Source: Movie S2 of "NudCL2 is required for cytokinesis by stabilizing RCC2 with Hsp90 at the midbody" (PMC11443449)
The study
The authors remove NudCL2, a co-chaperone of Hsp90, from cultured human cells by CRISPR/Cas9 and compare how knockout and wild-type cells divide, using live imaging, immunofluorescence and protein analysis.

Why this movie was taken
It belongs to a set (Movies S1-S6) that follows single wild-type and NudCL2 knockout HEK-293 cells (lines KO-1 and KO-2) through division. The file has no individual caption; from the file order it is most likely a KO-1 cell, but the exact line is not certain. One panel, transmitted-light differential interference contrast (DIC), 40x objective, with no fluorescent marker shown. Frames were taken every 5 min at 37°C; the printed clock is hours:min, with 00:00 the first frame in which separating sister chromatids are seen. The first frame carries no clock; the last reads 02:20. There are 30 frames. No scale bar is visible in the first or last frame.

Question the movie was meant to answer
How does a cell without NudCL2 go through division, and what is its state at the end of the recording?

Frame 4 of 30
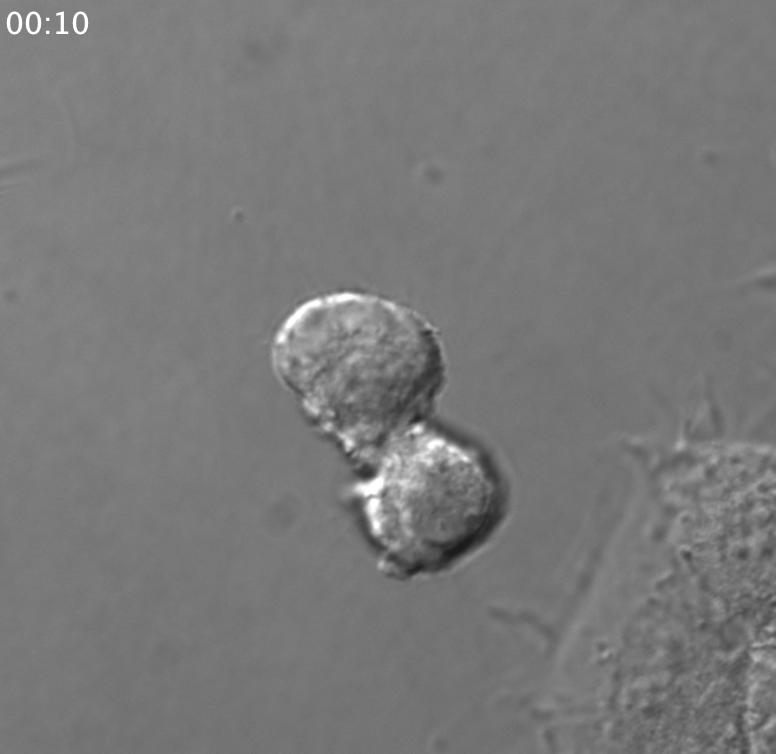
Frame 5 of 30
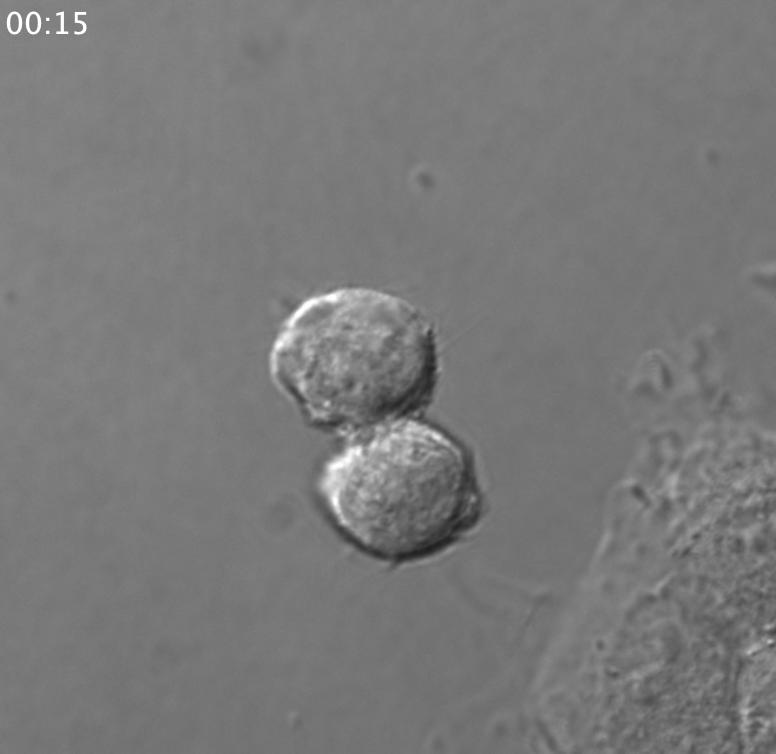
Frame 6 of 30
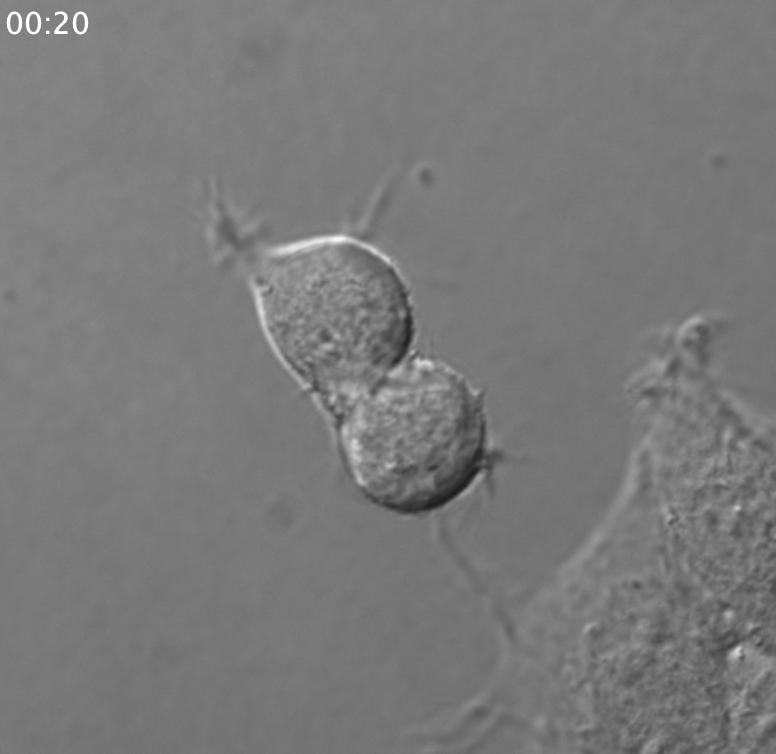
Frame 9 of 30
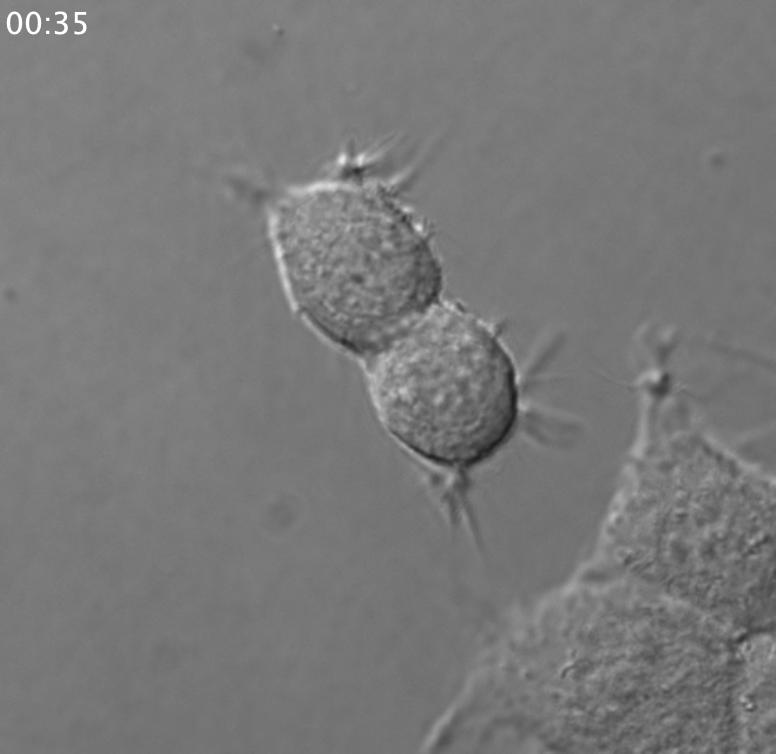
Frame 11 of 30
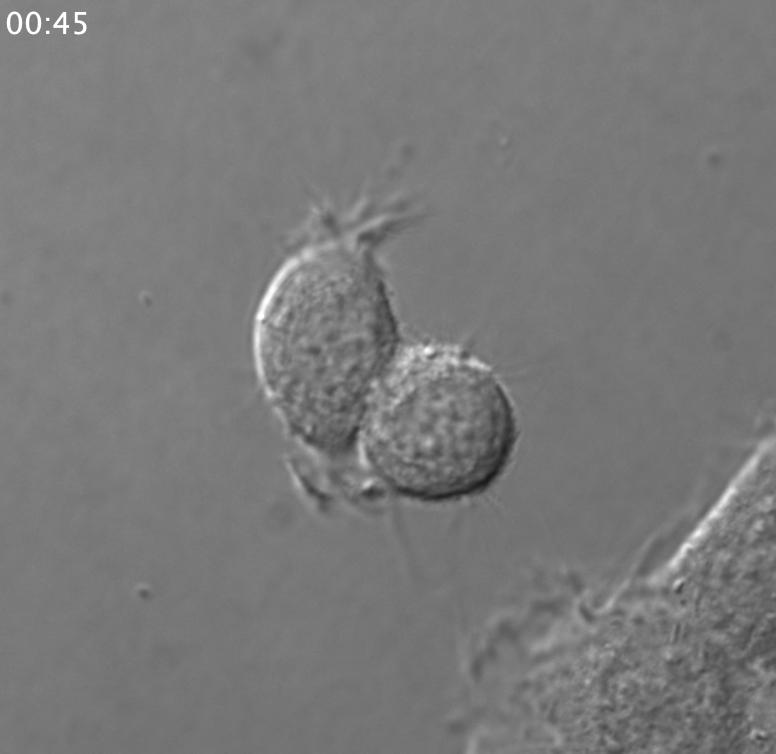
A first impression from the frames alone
Prompt furrow without a visible thin bridge, ending as two nuclei in one outline. Seen: both flanks cut in by 00:10, yet in no later frame does a long thin bridge join the sisters. The waist is still broad when both lobes pull outward at 01:50, and by 02:20 the outline is nearly continuous around two nuclei. Known: a closed ring normally leaves a narrow midbody bridge, and furrow regression gives a binucleate cell. Inference: the fault may lie in completing the furrow or keeping it closed, not in starting it or only in the final cut. Tightly adherent sisters hiding a short bridge would look similar.

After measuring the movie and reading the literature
Dividing knockout cell shows no thin connecting bridge
One human cell lacking NudCL2 pinches in quickly, but its two halves stay broadly pressed or joined together with no visible thin bridge, and it ends with two nuclei in one outline; whether the halves ever closed off from each other cannot be decided from this movie.

What cannot be tested comes first: these are single-plane DIC movies, so neither membrane continuity nor shared cytoplasm can be shown, and the claim concerns one cell.

What the cell does. The NudCL2-null cell elongates in anaphase and is indented on both sides by 00:10. From then on its lobes stay broadly together. No thin bridge is seen in any frame, even when both lobes spread at 01:50, and the last frame shows two nuclei in one nearly smooth outline. The observation is right.

Does it mean that the ring failed to close? The evidence divides. For it: measured alike, the S2 neck is 0.68 of lobe width at 00:10-00:15, against 0.41-0.43 in knockout S3 and 0.30 in wild-type S1 at 00:20. S2 is therefore the less constricted cell, although the mask over-estimates width and the earlier S1 frames were unusable. Against it: wild-type S4, whose sisters stay touching, also shows no free bridge for about 1 h 40 min and then pulls one out, so a missing bridge is not diagnostic. S3 narrows, then settles into broad contact and ends much like S2. And S2 carries a line between its lobes that beats nuclear texture in every one of 40 jittered placements in 5 of 8 frames (00:50 and 01:55-02:10; medians 1.52-2.40, S3 line 1.85-2.30). It is absent at 01:50 (0.91), unclear at 02:15 (1.11) and 1.48 at 02:20. The line is thus intermittent, its loss is not monotonic, and a groove or nuclear edge could contribute.

Best account (about 50%): deep ingression, re-apposition and late furrow regression. A stalled open furrow (about 25%) and two adherent but separate sisters (about 22%) remain open. No molecular cause was tested.

The paper. Fig. 1C prints this very cell as KO-1. The authors state that about half of knockout cells show full ingression and then regression and plot failure rates. 'Full' ingression is not directly visible in this example; that is a caution about the example, not the population. Acute loss of NudCL2 and RCC2 knock-down look similar. Fig. 2 shows midbodies in knockout cells, with disordered markers.

Literature. Late furrow instability ending in multinucleation is described for septin, anillin and PI(4,5)P2 defects. Loss of the related NudC lengthens the bridge instead. Reduced myosin-9 after NudCL2 loss in A549 cells is only a lead.

Verdict: a real, already reported phenotype; this movie cannot place the fault before or after closure.

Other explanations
(a) Ring stalled before closure, leaving an open waist (first reader's inference). For: S2 neck ratio 0.68 against 0.41 (S3) and 0.30 (S1); no line at 01:50. Against: line in 5 of 8 frames; blebs and mask excess widen the neck; 5-min sampling and one plane can miss the narrowest moment; 1 cell only, and S3 does narrow. About 25%. 
(b) No failure within the recording: adherent sisters, bridge hidden or already cut. For: line up to 02:10 and score 1.48 at 02:20; S4 looks joined and then separates; filming stops at 02:20. Against: outline nearly continuous; the authors print this cell as a failure. About 22%. 
(c) Focus, drift or display artefact: frames distinct, background stable. About 3%.

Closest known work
PMC11443449 (source; opened): same cell, same end state; differs in calling ingression 'full', which S2 does not itself show. PMC12886786 (opened, passages): PIPKI-gamma loss scatters anillin and septins; its discussion lists septin, anillin, PI(4,5)P2 and MgcRacGAP defects that give furrow instability, retraction and multinucleation - same class, other molecules. PMC4830538 (opened, passages): loss of the related NudC gives an elongated bridge - opposite look. PMC7360774 (opened, passages): NudCL2 loss lowers myosin-9 in A549 cells - a lead only, not tested in dividing HEK-293 cells. Abstracts only: PMC5691081, PMC3909275. What is left as new: only that this one published example has a wider neck than its KO-2 companion and an intermittent line between sisters.

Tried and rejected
Automatic waist over all frames: failed or gave no waist cut in about half. S1 neck at 00:10-00:15: rejected, mask too wide. Missing bridge as proof of an open waist: rejected because of wild-type S4. Line score as proof of membrane: rejected; it is DIC contrast in one plane with hand-placed nuclei and can catch a groove or nuclear edge. Searches found no closer case.

